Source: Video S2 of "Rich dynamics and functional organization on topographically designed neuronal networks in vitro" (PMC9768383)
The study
The authors grow primary cortical neurons from rat embryos on PDMS discs, 6 mm in diameter, that are flat (control) or carry a relief about 70 µm high, shaped as parallel tracks or randomly placed square valleys (300 or 600 µm wide). They record spontaneous activity over development and ask how topography affects it.

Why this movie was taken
It is a close-up example of the raw recordings, showing a small region of a "squares" culture at day in vitro 14, with no stimulation. Neurons express the calcium indicator GCaMP6s, delivered by adeno-associated virus (grey, brighter when calcium rises with activity); glia are present but not labelled. The design has two levels, the valley bottoms and the surrounding top surface, so not everything need be in focus. Single panel; the printed clock runs from 0.20 to 119.80 s, and playback is 6x real time. Scale bar 50 µm.

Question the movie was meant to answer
What spontaneous calcium activity do neurons show on and around the square relief, where, and when?

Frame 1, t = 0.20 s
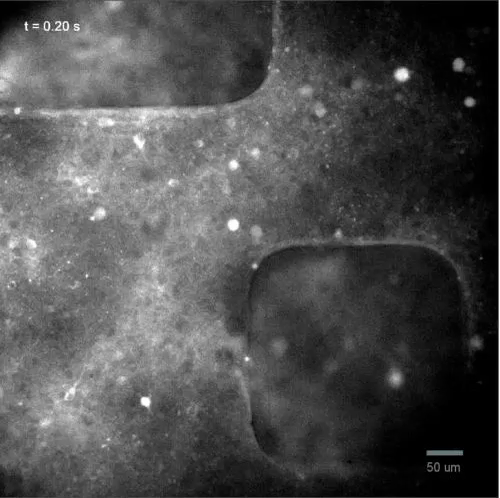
This is a two-week-old network of rat cortical neurons, wired by axons and dendrites across a plateau and the floors of square valleys about 70 µm deep, with unlabelled glia among them. By this age, cultured cortical neurons have generally formed working synapses, and recurrent excitation can recruit many cells into spontaneous bursts, which inhibition and synaptic depression help to shape and end. Spikes open voltage-gated calcium channels, and calcium binding brightens GCaMP6s. The sensor rises over a few hundred milliseconds and decays over a second or more, so it reports bursts better than single spikes. With no stimulus, any activity will be the network's own, and the question is whether cells on the two levels fire alone or together.

The plateau is in focus: a fine, continuous haze of labelled neurites surrounds scattered somata, and one neuron extends a tapering process from a cell body with a dimmer centre, as expected when GCaMP stays out of the nucleus. Somata on the valley floors are blurred because they lie below focus, so their dimness does not mean silence. Several compact, round cells are very bright; they could be active, heavily expressing or calcium-overloaded and unhealthy. One frame cannot separate these, so it serves as a baseline, probably between bursts.

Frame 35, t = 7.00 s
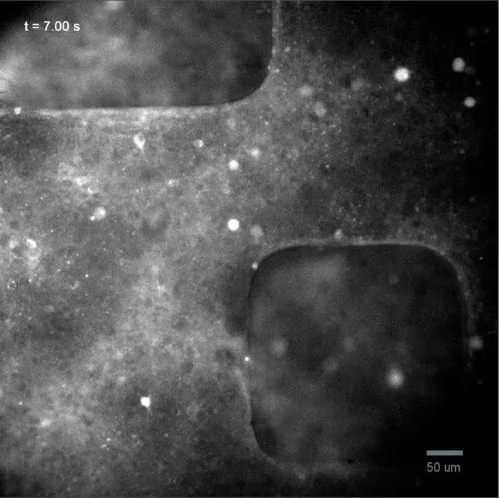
A small group of neurons on both levels fires loosely together, without a network-wide burst. The first frame was not a quiet baseline for every cell: a neuron on the lower plateau was already in a calcium transient, which fades by about 2.4 s. The tapering-process neuron itself stays at rest throughout.

At 3.2 s a plateau neuron beside the tapering one lights up. Over the next second about a dozen somata join, including branching neurons on the lower plateau, a neuron near the upper valley's corner and, at 4.0 s, the lower-plateau neuron again. Discrete round and elongated cells on both valley floors brighten with them, so the floors are active and in step with the plateau. Most cells fade over the next two seconds, which fits calcium clearance plus slow unbinding from GCaMP6s.

The neuropil rises only slightly, suggesting that shared synaptic drive reached a few connected cells without recruiting the network. A staggered start, spread over about 0.8 s, also leaves room for cell-to-cell relay.

The compact, very bright cells stay constant, which favours high expression or calcium overload over ongoing bursting.

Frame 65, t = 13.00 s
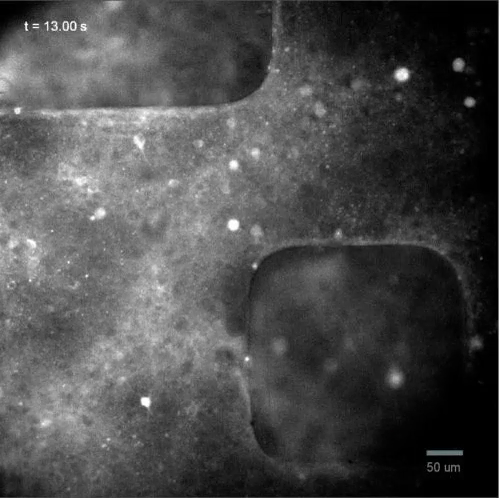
The network fires its first population burst of the movie, from a particular set of neurons on both levels. At 7.2 s a branching neuron below the upper valley, somata in the corridor between the valleys and a cell on the lower valley's floor brighten faintly. By 7.4 to 7.8 s about 35 somata are loaded with calcium, including cells on both valleys' rims, and this time the neuropil brightens with them. That shared rise within 0.4 s suggests recurrent excitatory synapses recruited the group, filling axons and dendrites as well as cell bodies.

The lower-floor cell is compact and far brighter than the floor around it, and several discrete cells on the upper floor rise too. Scattered light would give a diffuse glow, so floor neurons probably fire with the plateau.

The neuropil loses half its rise in about 0.8 s and the somata in about 1.8 s, consistent with a brief burst followed by calcium clearance and slow sensor decay. Near 10.2 s a lower-plateau neuron fires with little else, then the network is quiet to 13 s, perhaps while depressed synapses and after-hyperpolarization recover. The compact bright cells did not respond, further supporting the view that they are not participating.

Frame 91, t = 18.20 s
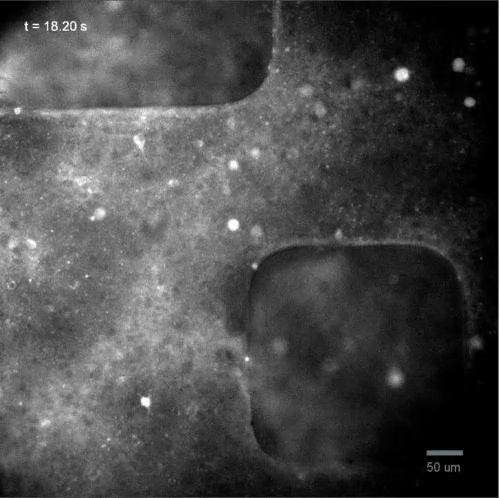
The network fires a second population burst about 6 s after the first, but from almost entirely different neurons. At 13.2 s faint signal appears along the corridor, and by 13.4 s a row of angular somata running to the far side of the plateau, a cluster beside the lower valley and cells on the lower plateau are bright with their dendrites and neuropil. Only about 3 of the 35 somata loaded in the first burst load again among the 39 here. So this burst does not require the first set to have recovered; a second, separately connected set probably ignited by its own recurrent excitation. What triggered it is not visible.

Two or three discrete cells on the upper valley's floor light up with this set, so it too spans both levels; the lower floor shows no clear response.

Calcium then clears unevenly. The neuropil has largely dimmed by 14.8 s, while many somata and thick proximal processes in the corridor still glow, several faintly to 16.4 s. Thin neurites have more membrane per volume, so their pumps and exchangers probably clear calcium faster; longer firing in those cells could also contribute. The network is quiet by 18.2 s, and the compact bright cells again do not respond.

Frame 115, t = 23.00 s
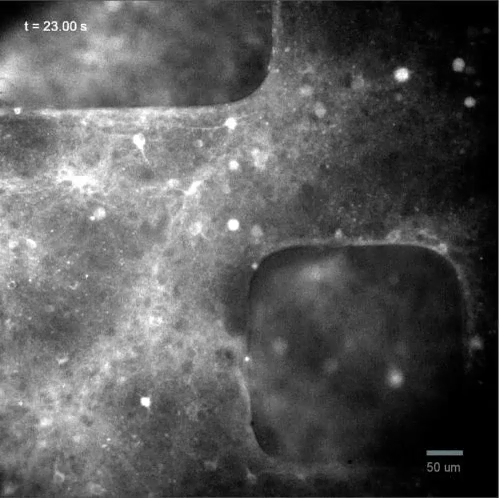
The tapering-process neuron fires with a small group before the network bursts for a third time. At 18.8 to 19.0 s it loads with calcium strongly enough to reveal a straight neurite about 150 µm long, plus a second one running beside the upper valley's edge. A round neuron near the lower valley's corner, another on the far side of the plateau and several discrete cells on the upper valley's floor rise in the same 0.2 s, about 14 somata in all. That synchrony points to shared input or direct connections crossing the relief. The surrounding neuropil stays dim, so this group does not recruit the network. Its thin distal neurite fades over the next 2 s while the soma stays bright, which again fits faster clearance from thin processes.

At 22.8 to 23.0 s the third burst loads corridor somata, dendrites and neuropil, cells on the lower valley's rim and discrete cells on both floors. About 25 of its 38 somata belong to the set that fired in the first burst, including the same lower-floor cell, and 11 belong to the second burst's set. Neurons are therefore recruited as recurring sets that can partly combine. The gap of about 9.6 s shows that burst timing is irregular. The tapering neuron does not rise again, so it is probably outside these sets.

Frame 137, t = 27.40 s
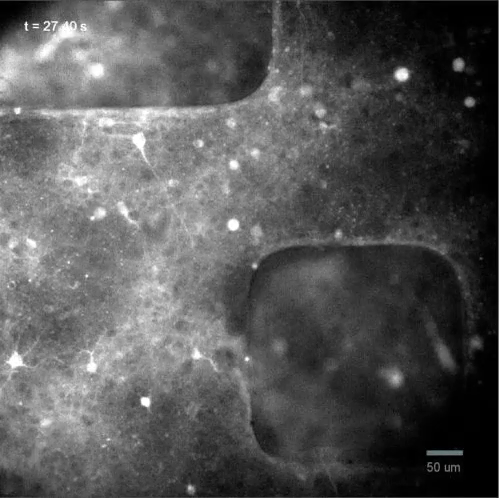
A third set of neurons now fires together, on both levels. The third burst's calcium clears first: corridor somata and processes fade between 23.0 and 25.2 s, and the network stays quiet to 26.6 s. At 26.8 s one branching neuron on the lower plateau and blurred cells on the upper valley's floor brighten first. Within the next 0.2 to 0.4 s other lower-plateau branching neurons, the tapering-process neuron, a cell below it and cells near the upper valley's corner follow, reaching about 48 somata. Hardly any of these fired in the earlier bursts, whose corridor cells stay dim; several did fire near 4 s and 19 s.

Round and elongated cells on the upper valley's floor brighten, as do an elongated cell and round cells on the lower floor. Their discrete shapes, with little plateau signal beside them, make scattered light an unlikely explanation, so this is strong evidence for valley activity in step with the plateau.

The neuropil rises about half as much as in the earlier bursts, so this could stay local or be the start of a larger burst. Shared synaptic input probably links these cells; they could include interneurons, but GCaMP cannot identify cell type. The early branching neuron is a leader in view, not a proven trigger.

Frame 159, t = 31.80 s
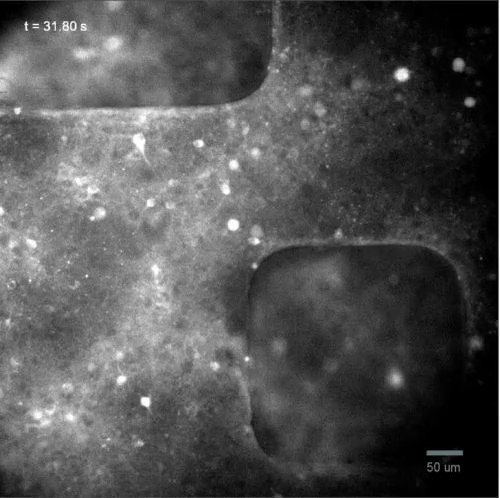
The third set's firing grows into the fourth and largest burst so far, engaging both levels. The cells bright at 27.4 s therefore look like early participants. From 27.6 s the signal spreads, and by 28.2 s somata, dendrites and neuropil saturate across most of the plateau. Recurrent excitation probably recruited this much larger set within about 0.6 s.

Yet the burst is not the whole network. Almost none of the somata loaded in the first and second bursts show up, even while this burst's somata stand out after the neuropil has cleared, so saturation is not hiding them. The dark gaps in the neuropil therefore mark cell bodies that stayed silent as well as unlabelled ones. Separate wiring, or inhibition of one set by the other, could keep them out.

On the lower valley's floor, many discrete cells that were dim at 27.4 s light up, firm evidence that floor neurons join. The elongated cell there rose about 0.6 s earlier, so firing is staggered.

Neuropil falls steeply by 30.6 s, while somata fade through 31.8 s. The early branching neurons dim first; a lower-plateau cluster and the tapering neuron outlast them, probably through longer firing or slower calcium extrusion. The compact bright cells stay unchanged again.

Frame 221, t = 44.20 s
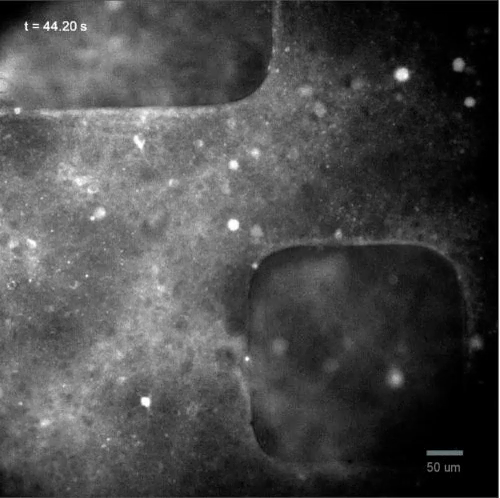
The network recovers from its large fourth burst, then fires a fifth, smaller one and falls quiet again. Residual somatic calcium clears between 31.8 and 36.0 s. At 37.0 s the branching neuron below the upper valley, corridor somata and the lower-floor cell brighten first, and by 37.2 to 37.6 s about 42 somata are bright, with a moderate rise in neuropil. Some 29 of them fired in the first burst, led by the same cells, so this set re-ignites as a unit. Only about 4 fired in the fourth burst: its many round somata stay dim, so the two bursts draw on nearly separate populations. The tapering neuron barely responds.

Discrete cells on both valley floors also brighten with this set. Neuropil is near baseline by 40.0 s, while the branching neuron and corridor somata fade more slowly.

The gap from the fourth burst is about 9.4 s, no longer than the gap before the third, so the largest burst was not followed by an unusual pause. That is understandable if its synaptic depression was confined mostly to another set of neurons. The network is quiet through 44.2 s.

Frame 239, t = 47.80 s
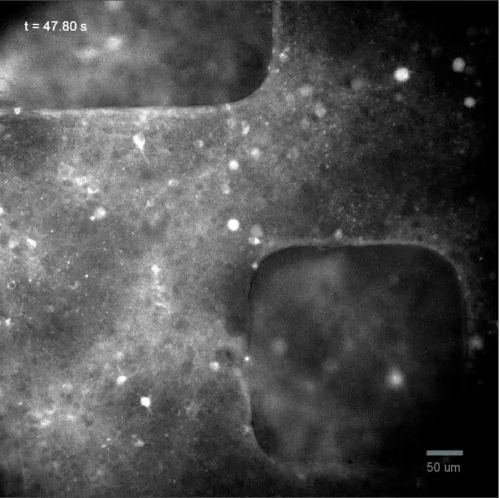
The network fires a sixth population burst, a large one, engaging both levels within 0.4 s. The plateau is quiet at 44.2 s, but from 44.6 s two dense clusters, between the valleys and on the lower plateau, glow with their neuropil, and branching dendrites fill across the plateau. Round and elongated cells on the upper valley's floor light up, as do many discrete cells on the lower floor, so floor neurons again join; which level led is unresolved. Most of its somata, about 91 of 128, also fired in the large fourth burst, and almost none fired in the first, second or fifth. The third set does not lead it visibly this time, so that early firing is not required.

This burst follows the smaller fifth by only about 7.6 s, but roughly 17 s after its own set last fired. Recovery is therefore better judged within a set than from the pause between any two bursts.

Fine neurites and neuropil fade mostly by 46.6 s, while several lower-plateau somata retain calcium at 47.8 s. The compact cells look unchanged, but the brightest are near display saturation, so small transients there could have been missed throughout.

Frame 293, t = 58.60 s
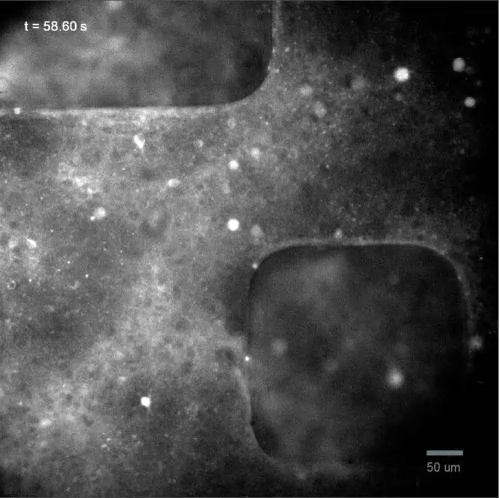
The network clears the calcium left by its sixth burst and enters its longest silence so far. Lower-plateau somata that still glowed at 47.8 s fade over about 2 to 4 s, round cells on the upper valley's floor dim too, and the neuropil settles at baseline. No population burst occurs for about 14 s after the sixth began.

Synaptic depression and slow after-hyperpolarization after a large burst could contribute, but the equally large fourth burst was followed by a pause of only about 9 s, so a chance lack of triggers fits as well.

The silence is not complete. At 49.2 to 49.6 s a lower-plateau neuron fills its soma and a straight process with calcium, then is dim by 51.4 s; it is the same neuron that fired on its own near 10.2 s. Two adjacent cells on the lower floor brighten near 53.2 s without any plateau signal, so floor neurons also fire locally. At 58.6 s the silence is ending: a corridor neuron brightens modestly, and faint signal appears at the same moment along the row of angular somata and the lower plateau that fired in the second burst.

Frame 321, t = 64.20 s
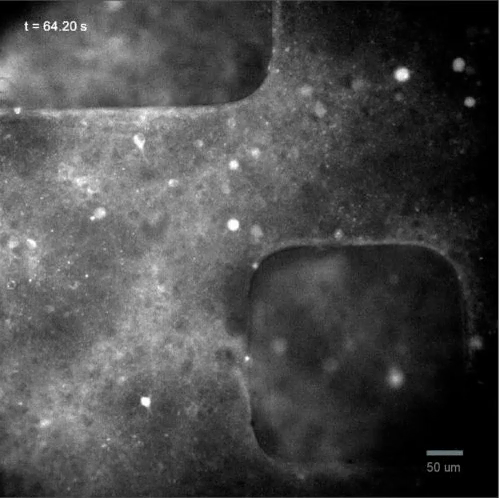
The network ends its long silence with a seventh population burst, which repeats the second burst almost cell for cell. From faint signal at 58.6 s it peaks by 59.0 s: the corridor neuron, the row of angular somata running to the far side of the plateau, the cluster beside the lower valley and lower-plateau cells brighten with their neuropil. About 30 of its 33 somata also fired in the second burst, some 45 s earlier. Such a stable membership suggests that fixed synaptic connections define the set. One lower-corridor soma appears as a ring, consistent with GCaMP staying out of its nucleus.

The same discrete cells on the upper valley's floor light up as in the second burst, so they belong to this set; the lower floor shows only a few faint spots. The tapering neuron's process brightens only modestly.

Neuropil falls sharply by 60.4 s and the corridor neuron dims by about 62.4 s, with quiet through 64.2 s. The burst is about as strong as the first three but far weaker than the fourth and sixth, despite roughly 14 s without a burst. Rest alone therefore does not set burst size; which set is recruited matters more.

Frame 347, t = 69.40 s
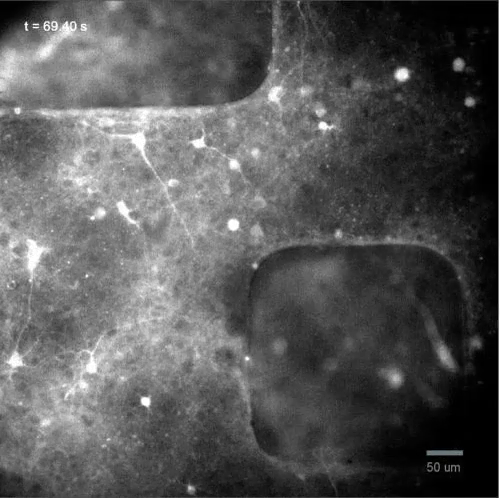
The second set fires again as the eighth population burst, and then the third set activates. At 64.4 s a lower-corridor soma brightens first, and by 64.8 s corridor somata and dendrites, the row of angular neurons and lower-plateau cells fill with calcium. About 24 of its 27 somata fired in the seventh burst less than 6 s before, so these synapses recover enough for a slightly smaller repeat within that time. Discrete cells on the upper valley's floor fire with them. Somata fade by about 67.6 s. A branching neuron near the edge of the plateau brightens nearly alone near 67.0 s.

At 69.0 s two lower-plateau branching neurons, cells near the upper valley's edge and an elongated cell on the lower floor rise. By 69.4 s they fire strongly with the tapering neuron, the cell below it, the neuron near the plateau's edge and cells on the upper floor, while the second set stays dim. This closely repeats the group seen at 27.4 s, including its early branching neuron, so chance co-firing is unlikely. Neuropil has already risen as much as in the eighth burst, making this a ninth burst, from a different set.

Shared input or strong mutual connections, probably crossing the relief, could bind them; a common excitable cell type is another possibility.

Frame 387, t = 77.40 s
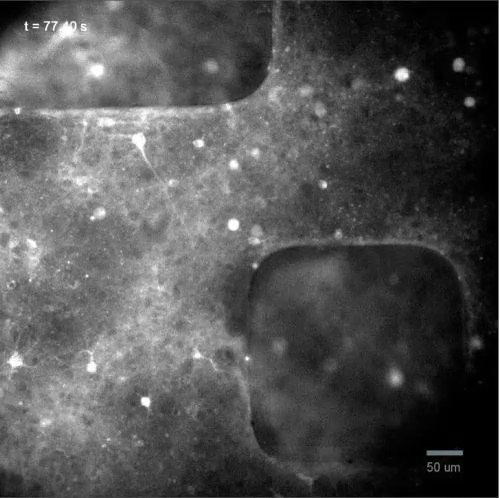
The third set completes its burst on both levels but does not ignite the large set this time. By 69.8 s about 66 somata are loaded and the neuropil has risen as much as in the first burst. The neuron beside the tapering one brightens along its process, a soma beyond it joins, and a large branching neuron on the lower plateau lights up next to an early member. Discrete cells on both floors join. Most cells fade by 73.4 s, with thin neurites dimming before somata. The many round somata that followed this set at 28 s stay silent, so the third set's firing is not sufficient to recruit them. Their own excitability, or inhibition, probably decides; they had rested about 24 s, so incomplete recovery from their last burst is an unlikely cause.

After quiet through 76.0 s, much of the same set activates again from 77.0 s, led by the same lower-plateau branching neurons. By 77.4 s the tapering neuron, a neuron near the lower valley's rim and discrete round cells on the upper valley's floor are bright too. The cell below the tapering neuron and the large branching neuron on the lower plateau stay dim, so membership is flexible. The tapering neuron also fired with upper-floor cells at 19.0 s, which suggests a lasting link between the levels.

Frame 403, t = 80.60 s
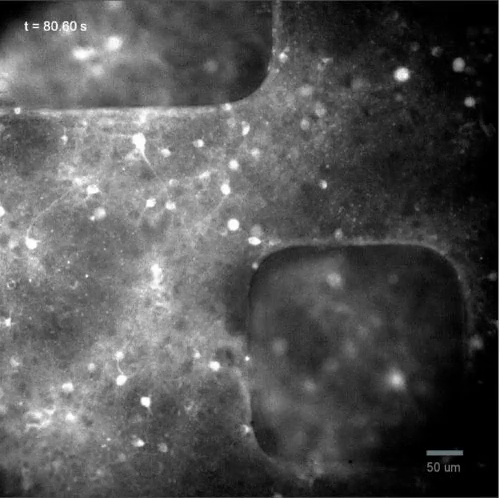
The network fires its tenth population burst, one of the largest, and this time the third set's activity does precede ignition. From 77.6 to 78.0 s, about 0.6 to 1.0 s after those cells lit up, somata, dendrites and neuropil become bright across the plateau and both floors. This repeats the fourth burst closely: some 186 of its 217 somata fire again. It supports the third set as an early participant in large bursts, but the failed spread near 70 s shows these cells cannot drive the large set alone, and the sixth burst began without them. The somata of the first and second sets again do not load, even after the neuropil has cleared, so this huge event still leaves two recurring sets silent.

On the lower floor, many discrete cells brighten, and an already bright one also rises and reveals a process, so it is an active neuron.

Neuropil falls after 79.0 s, while somata clear more slowly. By 80.6 s the early branching neurons and an early upper-floor cell have dimmed, whereas later recruits and the tapering neuron still glow. The early cells may fire briefly or clear calcium faster; an interneuron identity is possible but untested.

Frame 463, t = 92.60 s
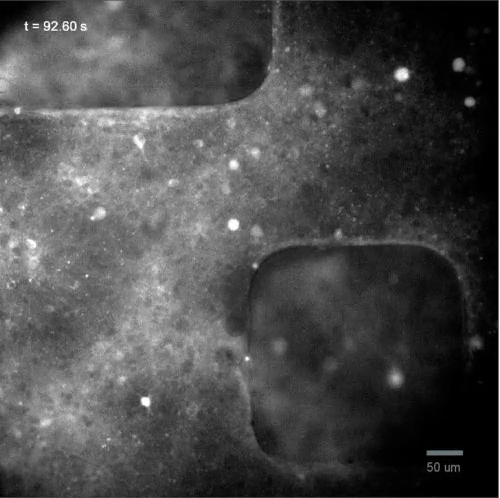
The network clears the calcium from its large tenth burst, then stays silent as a population. Most somata dim steeply by 82.6 s and are near baseline by 84.6 s on both levels, with a few corridor cells slowest. The tapering neuron settles to a soma with a dimmer centre and a short visible process, so that appearance is its resting state. The bright lower-floor neuron dims but stays conspicuous, probably from high expression.

No burst occurs by 92.6 s, about 15 s after the tenth began. The three large bursts have been followed by pauses of about 9, 14 and now at least 15 s, which weakly fits synaptic depression and slow after-hyperpolarization. However, the first and second sets took no part in those bursts, so their silence cannot come from their own depletion; a lack of triggers, or inhibition, must be considered.

Around 87.5 s a branched, thin process on the lower plateau fills with calcium alone and has faded by 90.6 s; it runs out of view, so its soma may lie outside the field. By 92.6 s two or three plateau cells begin to brighten.

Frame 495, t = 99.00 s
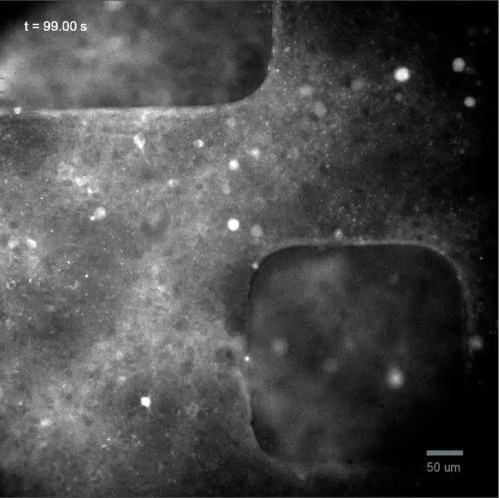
The network stays silent as a population, but about twenty neurons fire together without igniting it. From 92.8 s a plateau neuron beside the tapering one fills with calcium strongly enough to reveal several dendrites and a long process running past a compact bright cell. A large branching neuron on the lower plateau, somata near the upper valley's corner and at the plateau's far side, an elongated cell on the upper floor and diffuse patches on the lower floor brighten too, so this co-activation probably spans both levels. Several of these cells were late, strong members of the third set's burst near 70 s, so this looks like a fragment of that set. The tapering neuron does not respond, and the neuropil rises only about half as much as in a burst.

The thin processes and most other cells are near baseline by about 95 s, but the first neuron's soma fades over about 5 s and still glows slightly at 99.0 s, probably through longer firing or slower clearance.

About 21 s have now passed since the tenth burst began, the longest gap yet. Roughly 15 s of rest did not let these cells ignite the network, so recovery alone is not enough; too few starters, or inhibition, probably limited the spread.

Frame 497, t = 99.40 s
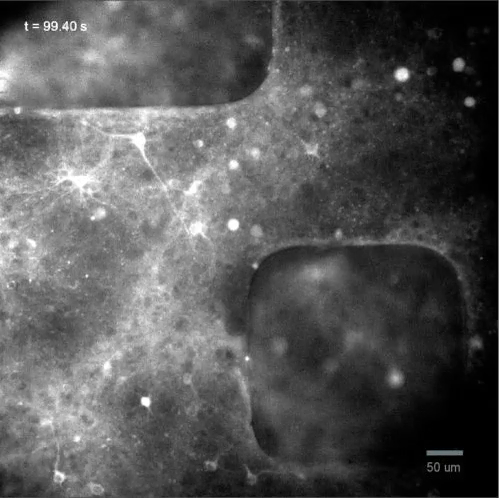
The first set fires again on both levels as the eleventh population burst, ending about 21 s without one, and its build-up can be seen. At 99.2 s the branching neuron below the tapering neuron is already loading its soma and dendrites with calcium. Corridor somata, lower-plateau cells and the lower-floor cell rise only faintly. By 99.4 s that branching neuron fills long processes, joined by corridor cells, lower-plateau neurons, a cell beside the upper valley's corner, a branching neuron at the far side and discrete cells on both floors, with neuropil as bright as in the first burst. Most of the somata that fired in the first and fifth bursts are back. The tapering neuron joins strongly, which it did not do in those bursts, so sets can gain a member.

The branching neuron was also among the earliest cells at 7.2 and 37.0 s, which makes it a consistent early responder but not a proven trigger: more spikes or brighter expression would also make its signal appear sooner, and the source may lie outside the field. Many cells rise within 0.2 s, which fits fast shared synaptic drive. The third set, which fired at 27.4 and 69.4 s, stays mostly dim, so this is a different group from the one that precedes large bursts.

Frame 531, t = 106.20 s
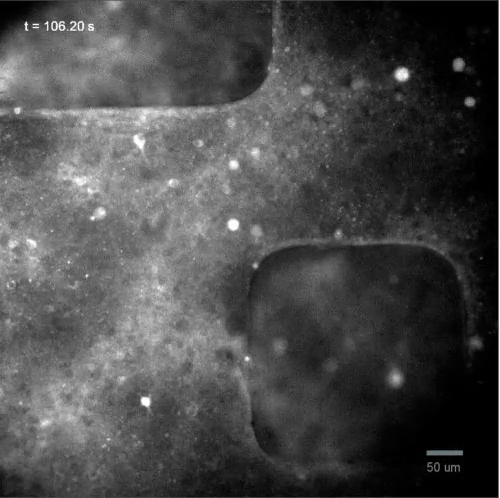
The first set's burst runs its course without recruiting the other sets. It peaks at 99.6 s with about the same neuropil signal as the first burst, and its members are dimming by 100.6 s. Neither the angular row of the second set nor the many round somata of the large bursts load with calcium, although both had rested for more than 20 s. Lingering synaptic depression is therefore an unlikely reason for the limited spread. Weak connections between sets, or rapid inhibition, probably confine it.

Neuropil loses half its signal in about 1 s and the somata in about 1.8 s, much as in the earlier bursts of this set. Calcium clears from the tips inward: the branching neuron's fine dendrites vanish by 101.6 s, and the tapering neuron's long process shortens toward its soma through 102.8 s, consistent with faster extrusion from thinner neurites. Responding cells on both floors also fade. A round plateau cell near the upper valley's corner dims too, so round shape alone does not mark inactive cells. Both levels then stay quiet until 106.2 s, when a faint rise begins along the corridor and lower plateau.

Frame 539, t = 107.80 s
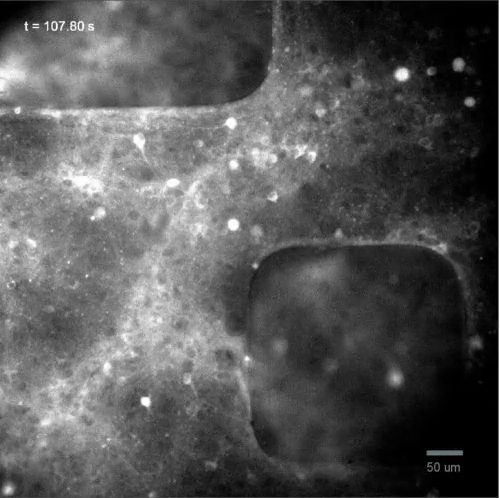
The network fires its twelfth population burst about 7 s after the eleventh, and two sets now fire in sequence. At 106.4 s the second set is already fully bright: the row of angular somata, corridor neurons, the cluster beside the lower valley and lower-plateau cells, with their neuropil. The first set, only starting then, catches up by 106.6 to 106.8 s, including the branching neuron below the upper valley. About 28 of the first set's 35 somata and 31 of the second's 39 are bright by 107.2 s. The second set probably excited the first across shared synapses, although a common input arriving at slightly different times would look similar.

Neuropil peaks at 106.8 s at roughly twice its level when either set fires alone, so burst size here reflects how many sets join. The first set fired again only 7 s after its last burst. The third set and the large-burst somata stay silent, and many dark, round gaps remain. The tapering neuron responds at most weakly.

Discrete upper-floor cells fire with the second set at 106.4 s, and the lower-floor cell with the first, so both floors take part despite added scatter. Neuropil falls steadily through 107.8 s, while several somata stay loaded with calcium, as after earlier bursts.

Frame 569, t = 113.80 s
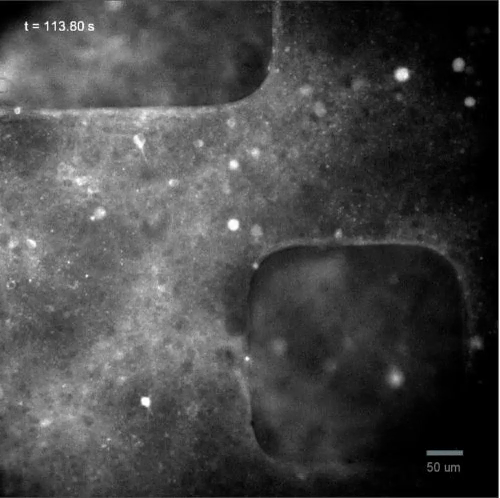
The network clears the calcium from its twelfth burst and fires no further population burst, leaving about 7 s since it began by 113.8 s. Neuropil and branching dendrites lose most of their signal by 108.8 s. Somata follow at their own pace: the neuron at the upper valley's edge, an oval corridor neuron and the row of angular somata still glow at 109.8 s, then reach a faint outline over the next few seconds. Longer firing or slower calcium extrusion in those cells would explain the difference.

The tapering neuron barely changes from its resting appearance, in line with its modest part in this burst. A small round cell among the compact bright ones fades from view while its neighbours hold steady, so that group mixes active and unresponsive cells. The discrete cells that fired on the upper floor dim as well, and the lower floor loses the glow around its one active cell by 108.8 s, so cells on both levels clear their calcium together.

